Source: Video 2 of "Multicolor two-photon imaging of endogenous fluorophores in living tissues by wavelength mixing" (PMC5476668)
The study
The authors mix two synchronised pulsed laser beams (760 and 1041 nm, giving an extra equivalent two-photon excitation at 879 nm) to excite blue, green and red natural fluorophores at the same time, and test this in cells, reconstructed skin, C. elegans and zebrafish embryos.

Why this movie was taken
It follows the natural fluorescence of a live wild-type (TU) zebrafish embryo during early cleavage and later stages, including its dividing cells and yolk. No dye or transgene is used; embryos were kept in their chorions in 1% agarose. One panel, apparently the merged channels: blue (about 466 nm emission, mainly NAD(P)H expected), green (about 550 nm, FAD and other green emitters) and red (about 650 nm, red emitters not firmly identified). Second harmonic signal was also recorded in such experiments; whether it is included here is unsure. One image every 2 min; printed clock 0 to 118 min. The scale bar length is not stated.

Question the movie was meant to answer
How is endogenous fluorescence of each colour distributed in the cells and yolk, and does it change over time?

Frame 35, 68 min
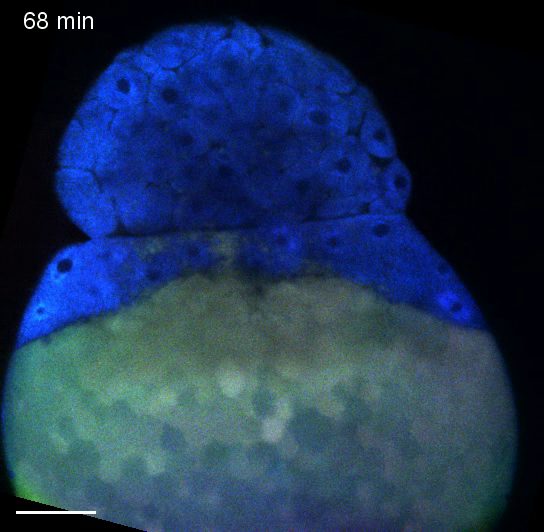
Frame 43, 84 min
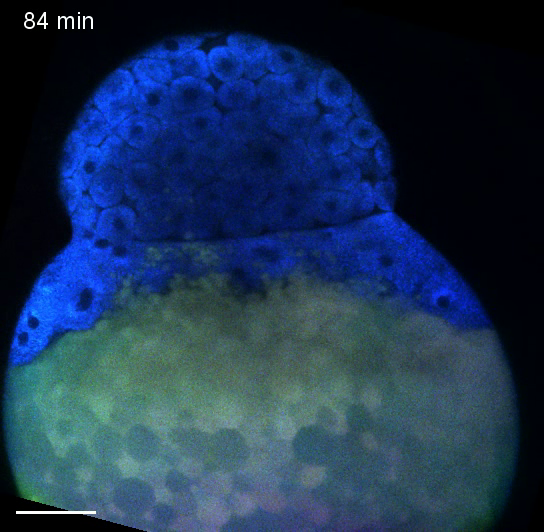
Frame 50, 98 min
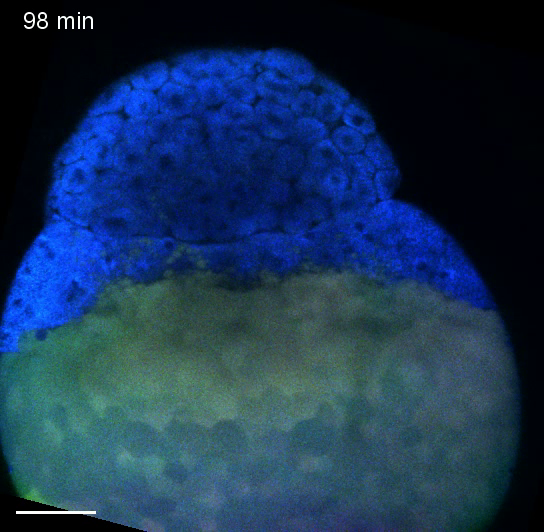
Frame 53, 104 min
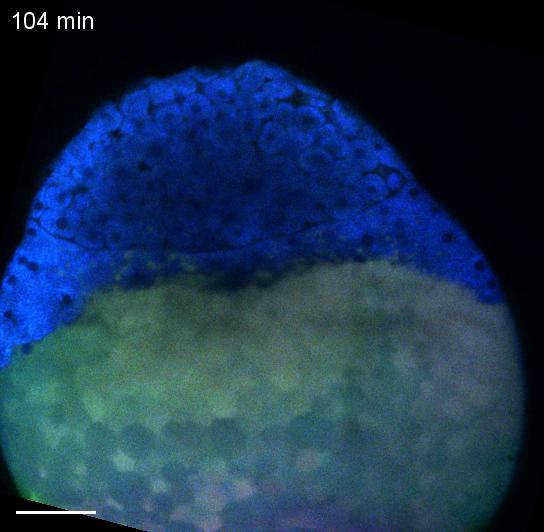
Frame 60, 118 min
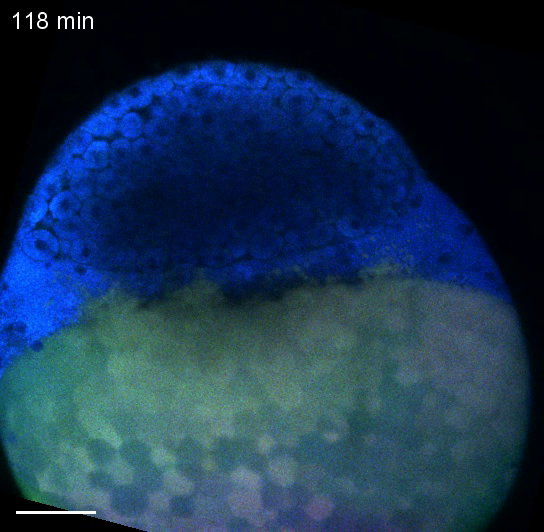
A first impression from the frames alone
Yolk-surface rhythm stays with the syncytial nuclei after the blastomeres lose synchrony. Seen: the yolk surface is smooth near 70, 88-92 and 108-112 min. It roughens and regains granules as syncytial nuclei become patchy (about 74-76, 94-98 and 116-118 min). At 94-98 and 116-118 min many cap cells keep round interphase nuclei, so the yolk surface follows the nuclei in its own cytoplasm, not the cap. Inference: the cell-cycle state of the yolk cytoplasm probably drives local contraction or streaming. Passive pushing by dividing blastomeres is less likely, which narrows the two causes left open in the summary. Only about three late cycles are seen, in one plane.

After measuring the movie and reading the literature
Yolk surface smooths and roughens each division cycle
In one zebrafish embryo the top of the yolk turned smooth and then ragged in step with six successive cleavage cycles, but the tests I could run do not show that it follows the nuclei in the yolk-side layer rather than the cells above.

During cleavage the zebrafish yolk cell shares cytoplasm with the lowest cells, and later carries nuclei of its own. The first reader proposed that a rhythmic smoothing and roughening of the yolk surface stays with those nuclei after the cap cells lose synchrony. The decisive comparison, band against cap, came out without a winner, so I put that first.

I tested yolk roughness against band and cap nuclear counts, allowing time lags and using phase-randomised surrogates. Band passed p < 0.05 in 1 of 30 tests and cap in 0 of 30; the band was the stronger in 14 of 15 overlapping comparisons, but not reliably so. Two or three late cycles in one embryo give little power. Experiments that would decide it, such as removing the cap, cannot be run here.

The rhythm itself is there. The yolk edge is smoothest at about 12, 26, 40, 54, 70 and 88 min: six cycles, two of them in the late window. The interval lengthens as cleavage cycles do. At 40, 54 and 70 min the outline of the embryo relaxes at the same time. Deep-yolk texture shows no matching dips, so defocus is a poor explanation. The third late cycle, near 112-118 min, is weak.

Nuclei appear as dark holes. Under nine detector settings, band nuclei drop from 86 to 88 min in nine of nine, and from 66 to 70 in seven of nine, as the surface smooths. The band then looks patchy at 72-76 and 92-96 min while the surface roughens. If lost holes mark envelope breakdown, which is inferred, smoothness falls near mitotic entry, the order known for amphibian eggs and in keeping with a zebrafish cytoplasm that is stiff in interphase and fluid in mitosis.

One event favours separate control: between 86 and 94 min band nuclei fall in nine of nine settings while cap counts stay within three. Against it, cap nuclei fall too from 66 to 70 min, in nine of nine, and the 112 min smooth phase has no band low. Passive pushing is less likely, since roughness is greatest when cap cells are small and a thick band intervenes. A shared cycle, or motion through one plane, remains open.

Video 1 cannot test this and Video 3 is a larva. The paper's passages, Fig. 4 and Figs S6-S7 show no such time course. Loss of blastomere synchrony at cycle 10 is published, with yolk nuclei excluded.

What remains is a described rhythm in one embryo, probably a new case of a known kind; its driver is untested.

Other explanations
1. Shared or lagged cycle in cap and band, either or both deforming the yolk. For: cap falls at 66-70 in 9 of 9 settings and at 86-88 in 7 of 9. Against: 94 min, band down in 9 of 9, cap unchanged. About 0.4; overlaps the general account.
2. Passive pushing by dividing cap cells. For: furrows and roughness occur together early. Against: roughness is largest at 56-82 min, when cap cells are small and a thick band lies between. About 0.15.
3. Whole-embryo movement through one plane. For: yolk and outline shift with the rhythm. Against: granules and local flank changes, no matching deep-texture cycle. About 0.15 as sole cause.
4. Segmentation or focus artefact. Against: three thresholds and direct viewing agree. About 0.05 for 26-88 min, 0.4 for 112-118.
5. Laser-stressed or abnormal embryo with a thick nucleated band. Not excluded; Fig. 4c has a similar waist.

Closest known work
NEAREST: PMC5636809 (passages opened): starfish contraction waves; summarises amphibian eggs as relaxing at M entry and contracting at M exit. Same: phase order. Differs: oocytes and eggs, not fish yolk at blastula.
PMC12916326 (passages opened): zebrafish cytoplasm stiff in interphase, fluid in M-phase. Same: fish, cycle-timed mechanics. Differs: first cleavages, blastomeres.
PMC10284390 (passages opened): Cdk1-linked actin flows in zebrafish oocytes; cites Shamipour 2019 (not opened) for fertilised eggs. Differs: oocyte stage.
PMC13680386 (passages opened): blastomere synchrony drops at cycle 10; YSL nuclei excluded, embryos deyolked. Differs: no yolk surface.
PMC9259616 (passages opened): recalls pulsed flows tied to fly syncytial divisions. Differs: insect.
LEFT AS NEW: only the description, in one embryo, of the yolk-surface rhythm running to 88 min in the presence of a nucleated yolk-side band.

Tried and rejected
Lagged correlation with surrogates: no significant band or cap lead after counting tests. Zero-lag correlation: no winner; best band value r = 0.50, shift p = 0.04, among many tests with a weak null. Some zero-lag signs change with the window and metric. Granule counts: one rise to 76 at 100 min, no clean cycle. Cap angle-time map: noisy. Video 1 contour: too noisy. Nuclear counts vary two- to several-fold with threshold; as a control, the whole-cap counter goes from 3 at 24 min to 18 at 30 min in synchronous cleavage, but it does not trough cleanly at every early cycle. The 118 min right-flank residual rise is not accepted as roughness.

